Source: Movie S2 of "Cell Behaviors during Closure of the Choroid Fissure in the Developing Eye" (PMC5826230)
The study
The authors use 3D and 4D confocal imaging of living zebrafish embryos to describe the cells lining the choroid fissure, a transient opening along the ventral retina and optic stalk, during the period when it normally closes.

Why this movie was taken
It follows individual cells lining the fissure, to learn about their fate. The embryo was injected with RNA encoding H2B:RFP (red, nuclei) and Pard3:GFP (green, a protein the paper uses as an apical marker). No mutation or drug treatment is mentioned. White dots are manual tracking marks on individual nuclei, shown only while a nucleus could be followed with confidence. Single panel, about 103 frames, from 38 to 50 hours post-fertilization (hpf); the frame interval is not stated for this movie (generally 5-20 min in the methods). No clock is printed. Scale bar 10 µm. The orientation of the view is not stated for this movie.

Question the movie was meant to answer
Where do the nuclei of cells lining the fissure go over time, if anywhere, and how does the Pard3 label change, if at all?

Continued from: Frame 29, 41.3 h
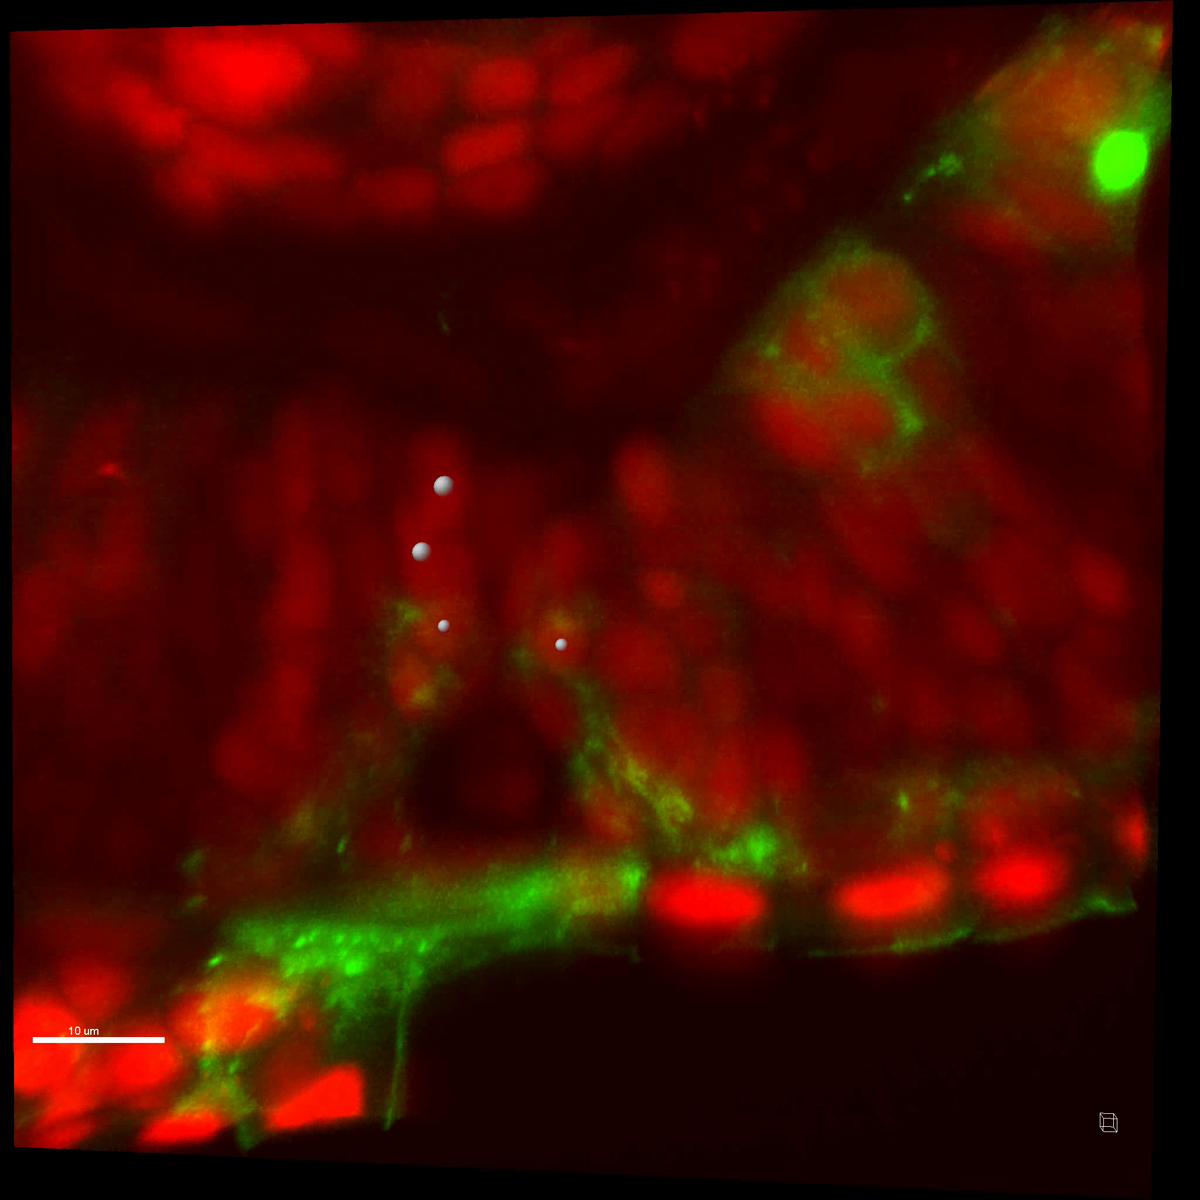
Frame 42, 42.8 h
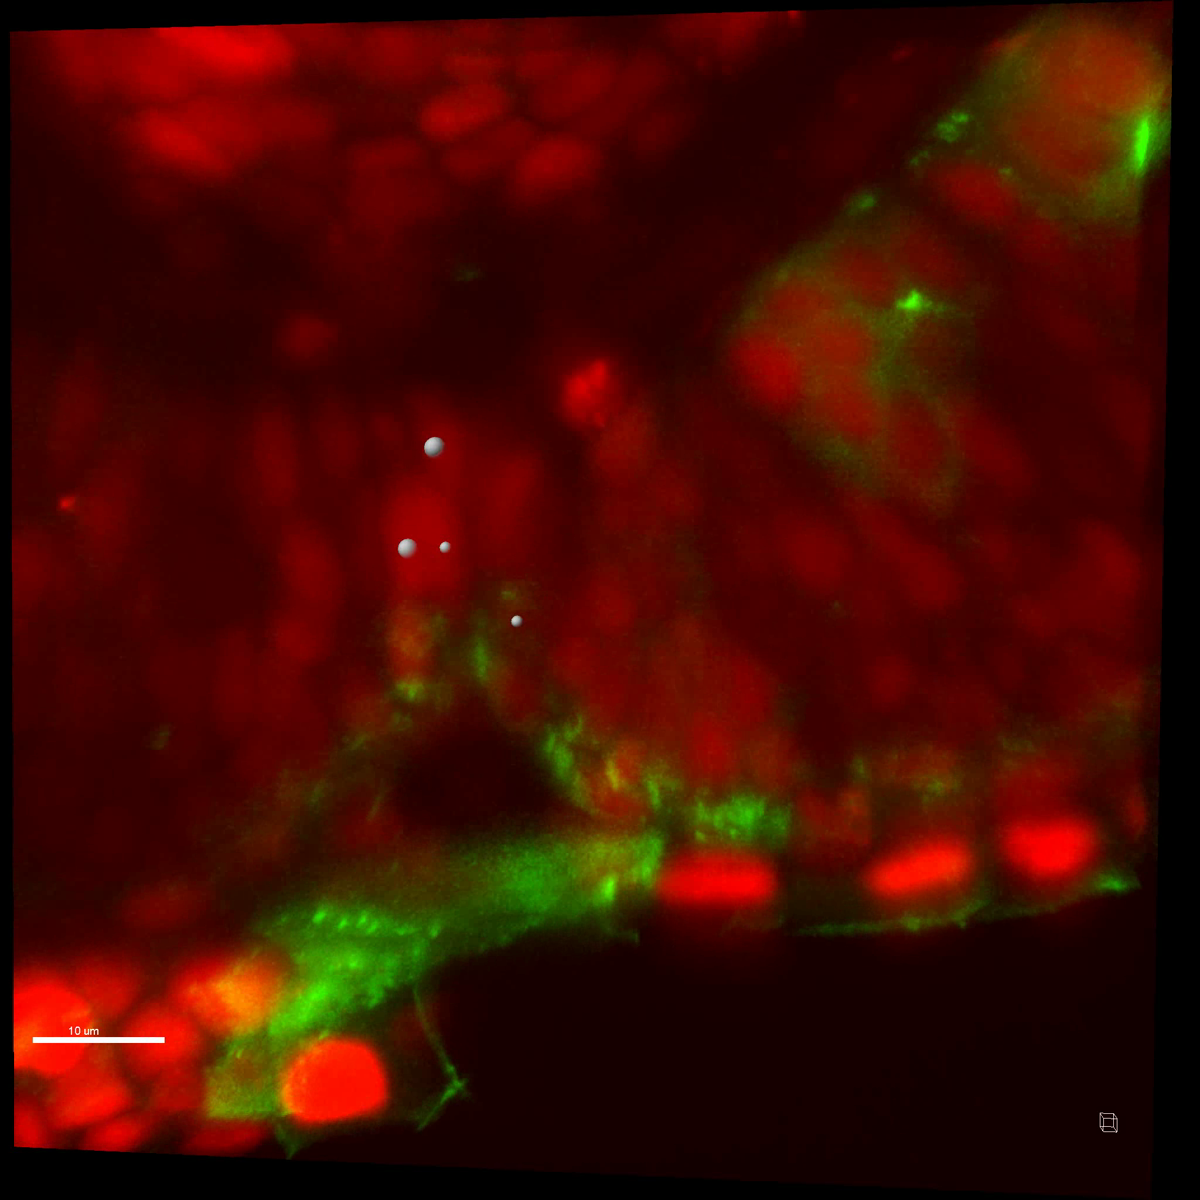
The lips draw closer while the sibling-side margin cells change order. Sideways separation of the lower tracked nuclei falls from about 9 to 5.5 µm, mostly after 42.0 h, and the gap-facing Pard3 streaks now lie roughly 5 µm apart, down from about 7.5 µm. On the opposite lip Pard3 forms an upright streak along the gap-facing side, so the two apical faces are turning toward each other. In other work, zebrafish margin cells align apically at the fusion plate before reorienting (PMC7829581). Pard3 remains at both folds with a dark seam between them, while lensward of it the seam is largely filled by nuclei.

Between 42.0 and 42.6 h, the lower nucleus on the sibling-side lip moves about 4 µm lensward beyond tissue drift, away from the Pard3 tip, and draws level with the nearer sibling, on its gap side. The siblings separate from about 5 to 8 µm, mainly at 42.0–42.4 h. Probably these nuclei slide basally within elongated cells and wedge past one another; they may overlap at different depths. The lower nucleus, which began skinward of its Pard3 tip, now lies about 5 µm lensward of it, a position expected of neural retina but not proof of that fate. The opposite-lip nucleus stays within its hook.

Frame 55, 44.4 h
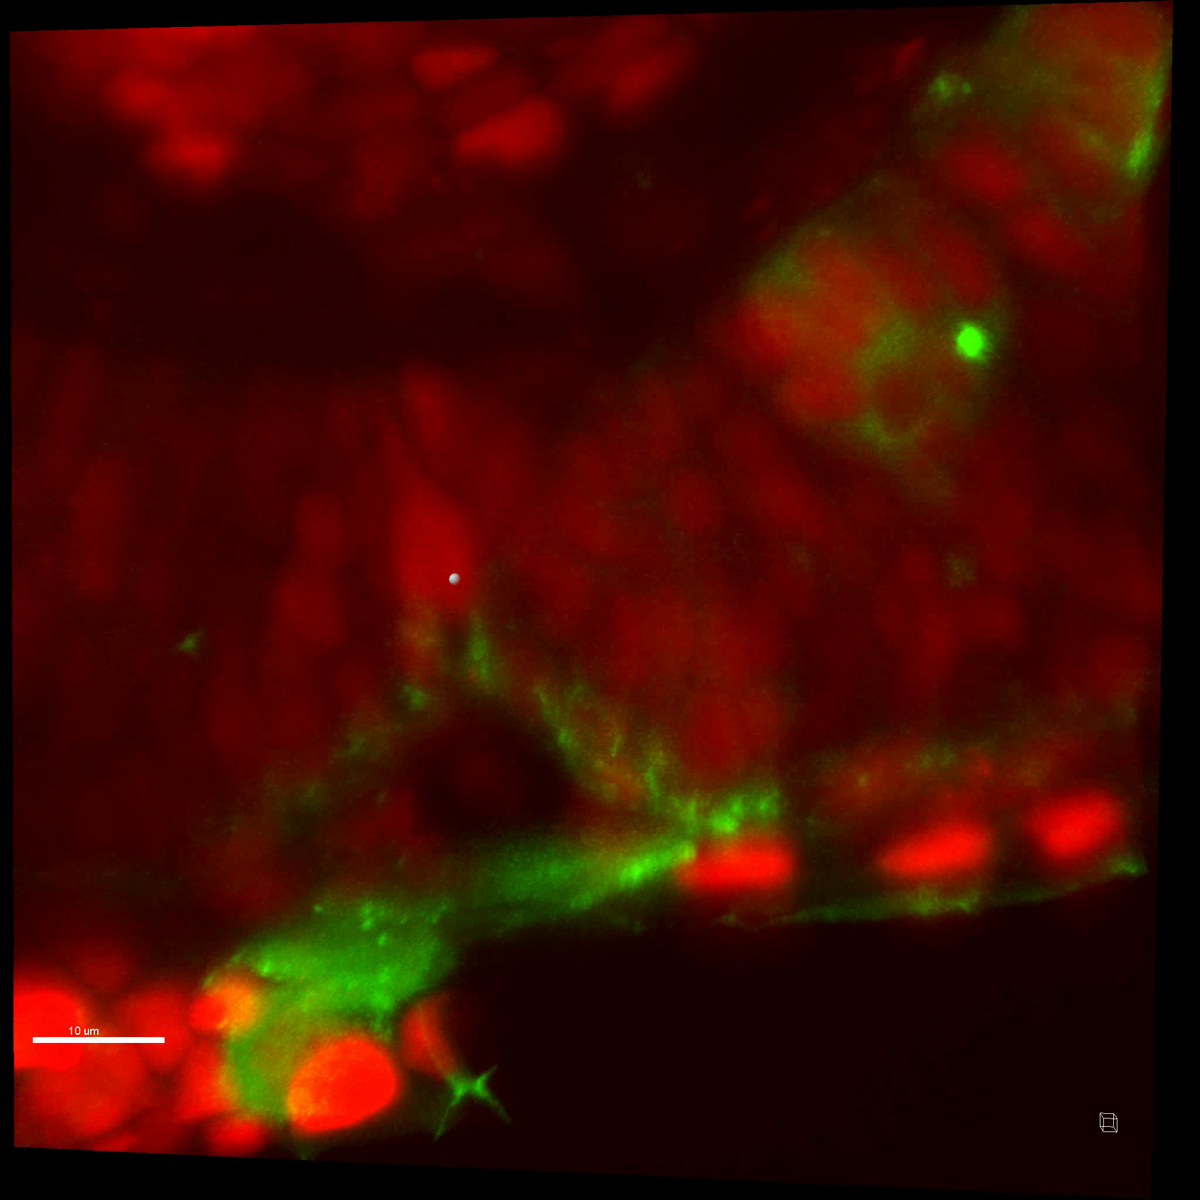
The two apical faces stand side by side while Pard3 recedes from the fissure's lens side. The upright Pard3 streaks are about 4 µm apart, but their lensward tips, chiefly the opposite lip's hook, fade and end about 3 µm closer to the skin than at 42.8 h. Lensward of them the dark seam is now hard to make out, because nuclear signal runs almost evenly across from lip to lip. Without a membrane marker fusion cannot be proved, but this is the arrangement expected if the lips join lens side first and the apical domain is withdrawn from the joined part. The vessel remains below the Pard3 ends.

The sibling-side nuclei keep moving along the margin. Between 43.9 and 44.1 h the lower tracked nucleus slips about 2 µm skinward, reversing much of its earlier lensward move and returning toward the Pard3 tip. The nearer sibling moves the same way while the deeper one edges lensward, widening their separation from about 8 to 11 µm. This reversal shows nuclei sliding back and forth, probably within elongated cells; all three stay lensward of Pard3.

Tracking ends after 42.8 h for the opposite-lip cell and after 44.2 h for both siblings. Crowding or depth change probably obscures them; their fates remain unresolved, and nothing shows that they died.

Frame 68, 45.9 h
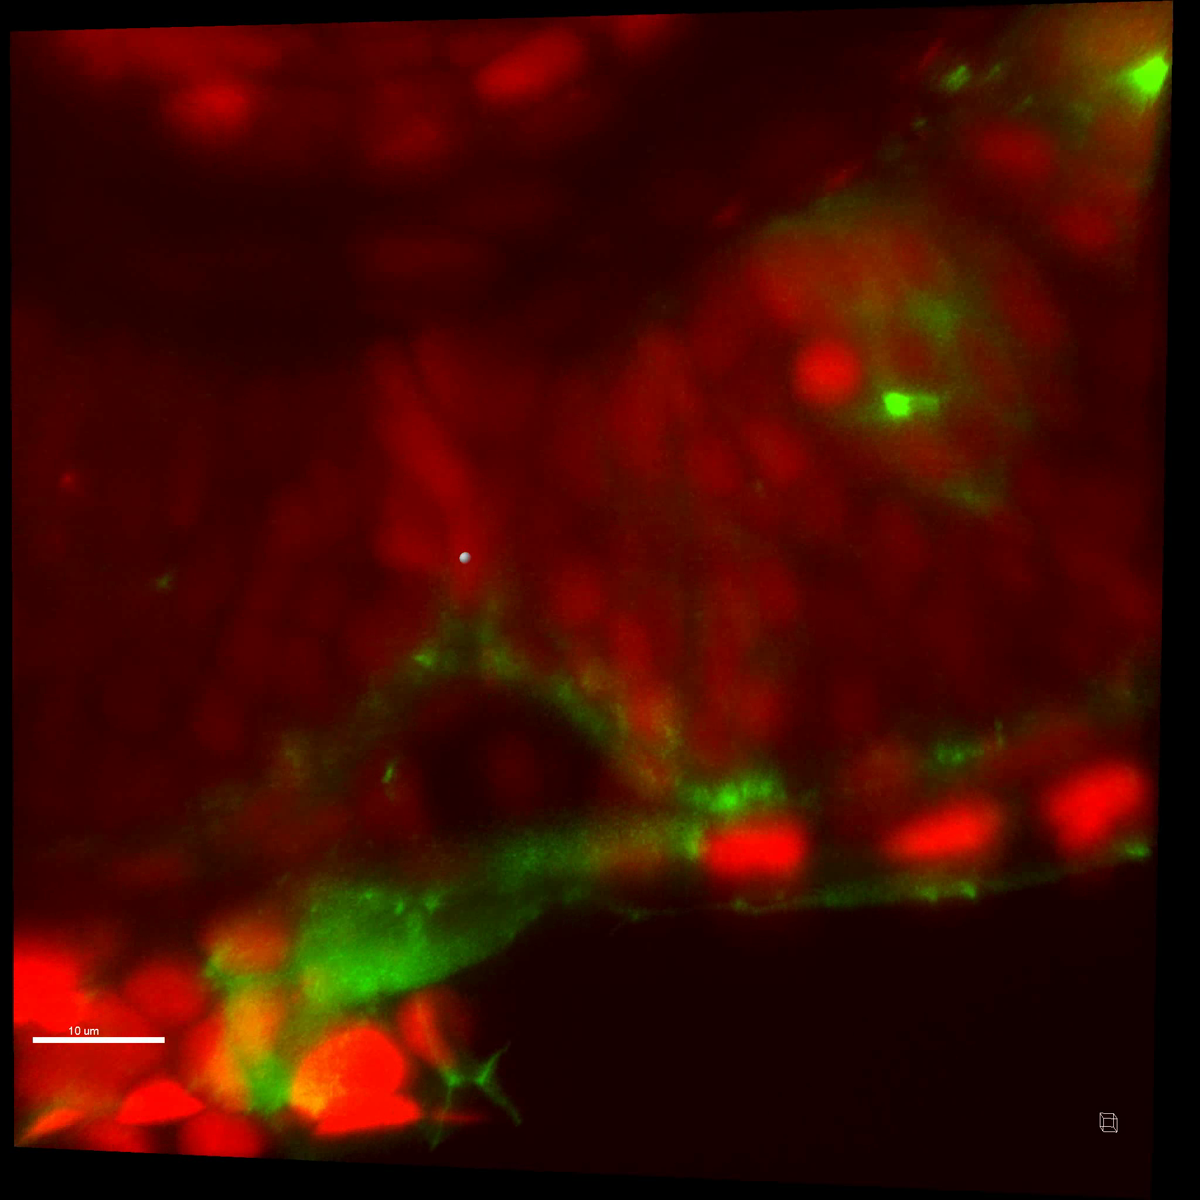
The apical faces now join into an arch over the vessel. Pard3 at the two folds shifts from an uneven, pointed peak to a smoother arch, mainly after 45.1 h. The sibling-side end rises about 1.5 µm lensward beyond tissue drift while the opposite lip's hook shortens, leaving the ends level, about 3 µm apart, with only faint signal between them. This suggests that facing apical domains are aligning and beginning to turn along the outer side of the retina, as reported after zebrafish margin contact (PMC7829581). The signals could still overlap in projection, so Pard3 continuity and fusion remain unproven. The rounded space beneath is probably the vessel rather than unclosed fissure: the dim bodies inside it brighten, fade and change number between frames.

The remaining tracked nucleus mostly follows tissue drift, just lensward of the arch, beside slender nuclei reaching toward the lens. This cell has thus stayed near the former margin for nearly eight hours.

Away from the fissure, a compact, spherical nucleus about 5 µm across becomes distinct at 45.6 h in the labelled cluster, near a new bright Pard3 focus. It may be entering mitosis or dying; no division or fragmentation is visible.

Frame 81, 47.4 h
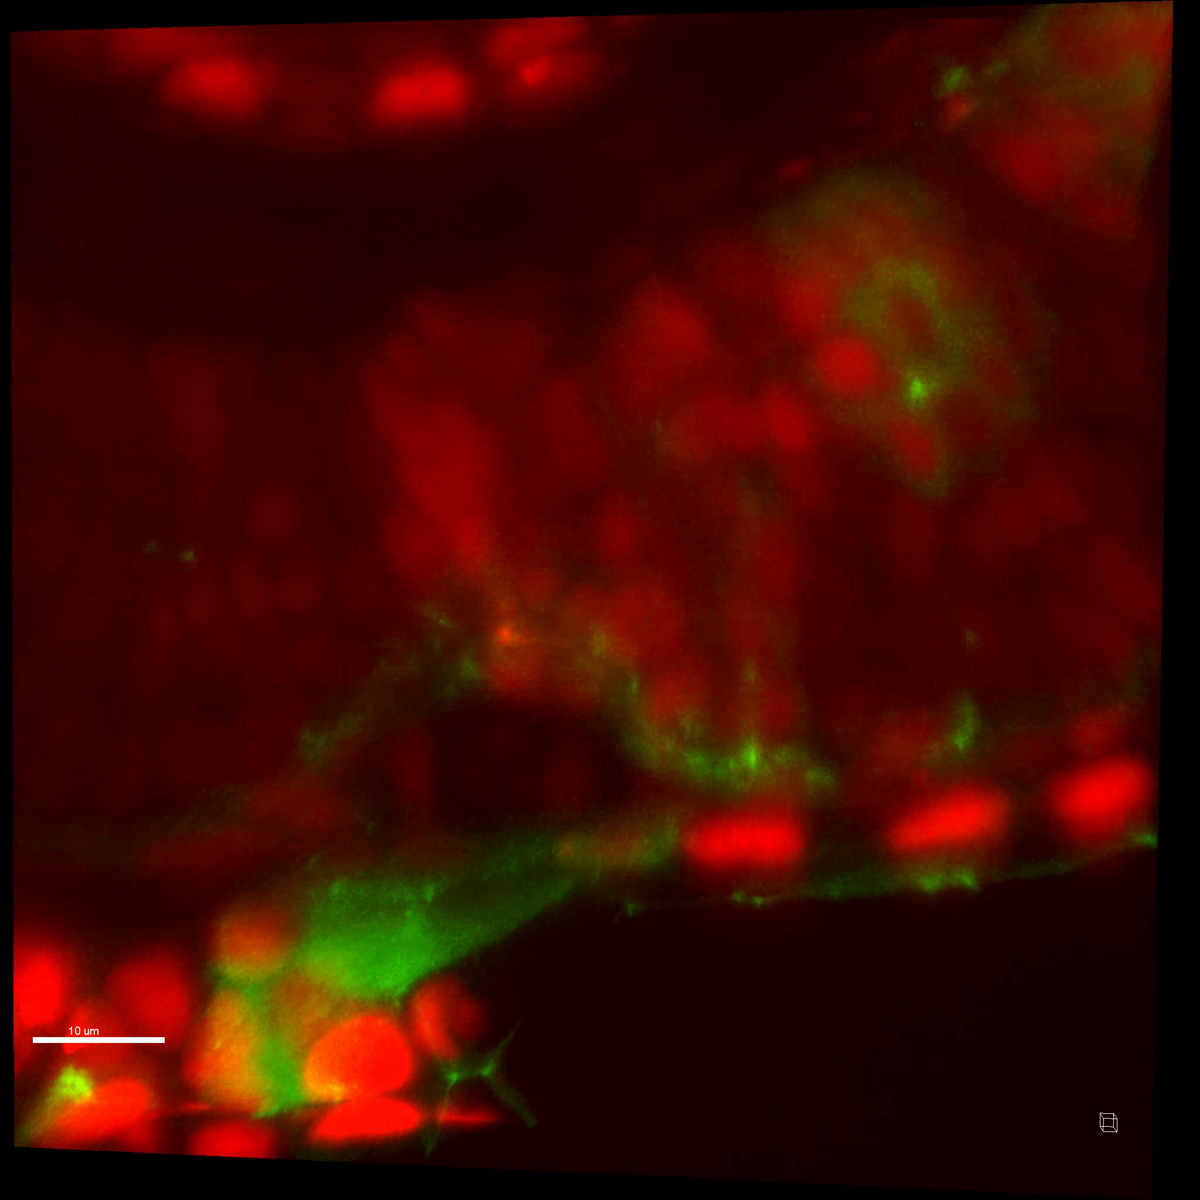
The last tracked margin nucleus withdraws from the apical side and moves deeper into the epithelium. It travels about 5 µm lensward between 46.2 and 46.7 h, while skin and lens barely shift, so it leaves the Pard3 arch and joins the brighter nuclei above. This probably is basal nuclear movement within an elongated cell. When tracking ends at 46.7 h it lies about 7 µm lensward of the Pard3 tip, whereas at 38 h it lay about 3 µm skinward of it. That position fits incorporation into neural retina, as zebrafish margin cells have been shown to do (PMC7215994), but identity was not marked and later movement is unknown.

Pard3 also rearranges: the arch broadens into a flatter, patchier roof over the vessel, with nuclei now lying among and beneath its patches at the junction. Cells may be crowding into the join, although depth overlap could mimic this. A small, very bright H2B spot appears there from 46.1 h and comes and goes, absent at 46.2 and 47.1–47.2 h. It could be condensed chromatin or debris moving through the plane; zebrafish studies report no apoptosis in the closing fissure (PMC7829581), so death is not the obvious reading.

In the retinal cluster, the spherical nucleus dims and returns without a metaphase plate or daughters, making the earlier suggestion of mitosis less likely.

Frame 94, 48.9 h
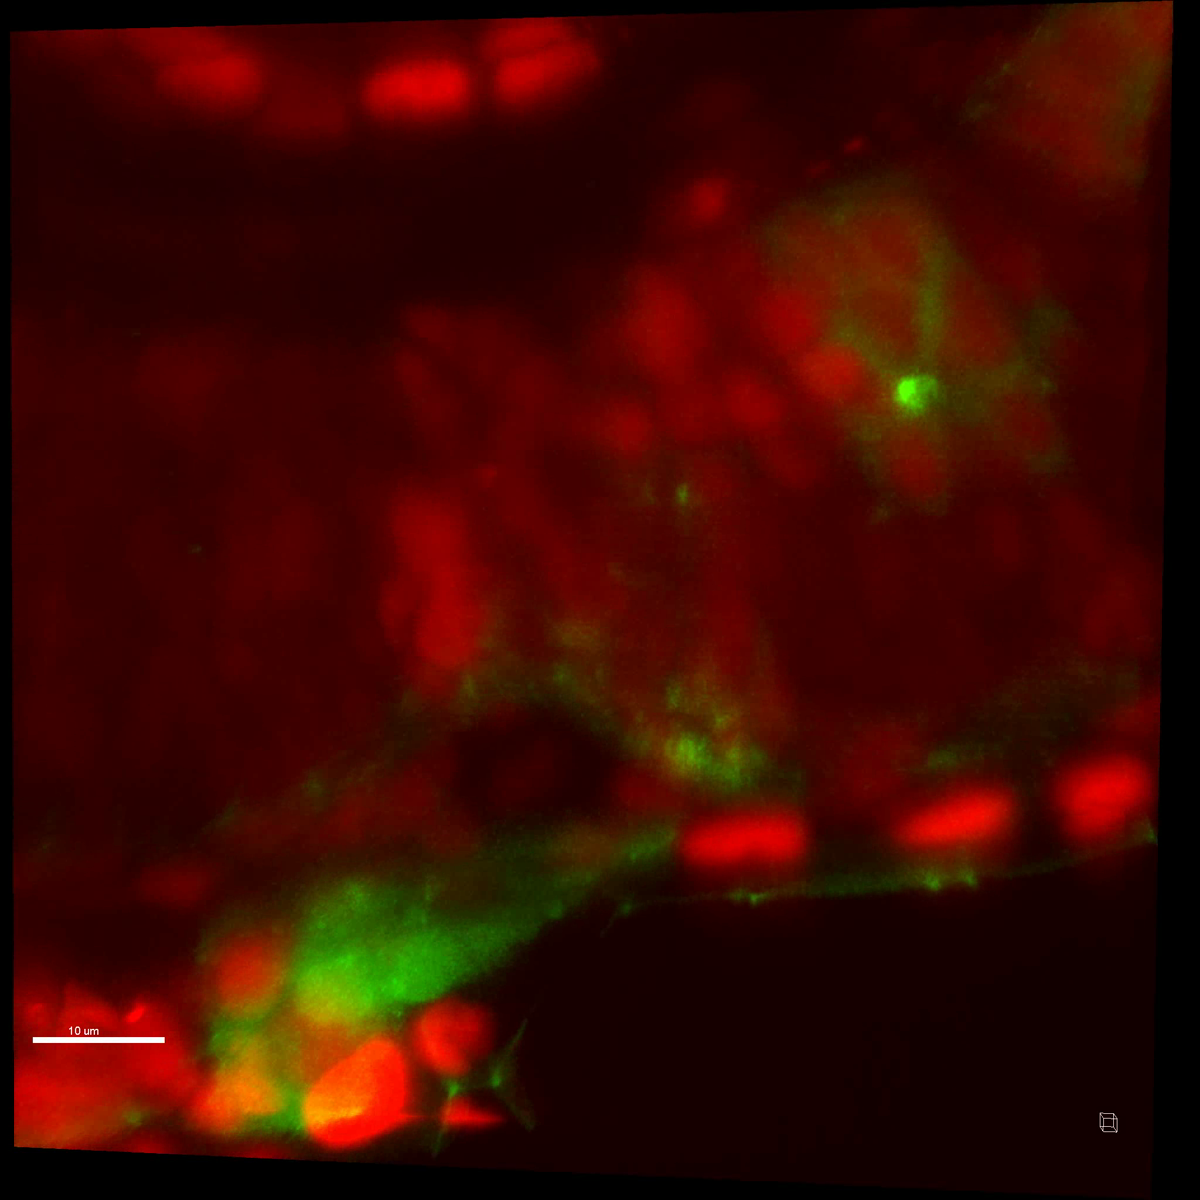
The Pard3 roof withdraws farther from the lens as margin nuclei slide back toward it. Its lensward reach drops by about 4 µm between 47.4 and 48.9 h while the lens and skin barely move, so a thicker band of nuclei now lies between Pard3 and the lens. Apical polarity is thus being cleared from the joined part and kept along the outer face of the retina; a small depth change could contribute.

The bright, elongated nuclei lensward of the junction extend several micrometres farther skinward by 48.9 h, mostly after 48.1 h, and now nearly reach the Pard3 roof. They may include the last tracked cell, but without its mark this is unproven, and nuclei entering from another depth could look similar. Such to-and-fro movement does not argue against incorporation: nuclei of retinal progenitors are known to travel between basal and apical positions, and these stay on the retinal side of Pard3.

The small H2B spot at the junction is lost at 47.8 h, returns as a bright fragment about 2–2.5 µm across through 48.8 h, and is gone at 48.9 h. Repeated loss and return suggest movement in depth, perhaps of debris, a dying cell or a particle carried by a phagocyte; these cannot be told apart here.

Pard3 still spans the junction in patches, and its brighter flank becomes a broader clump. The vessel remains open below.

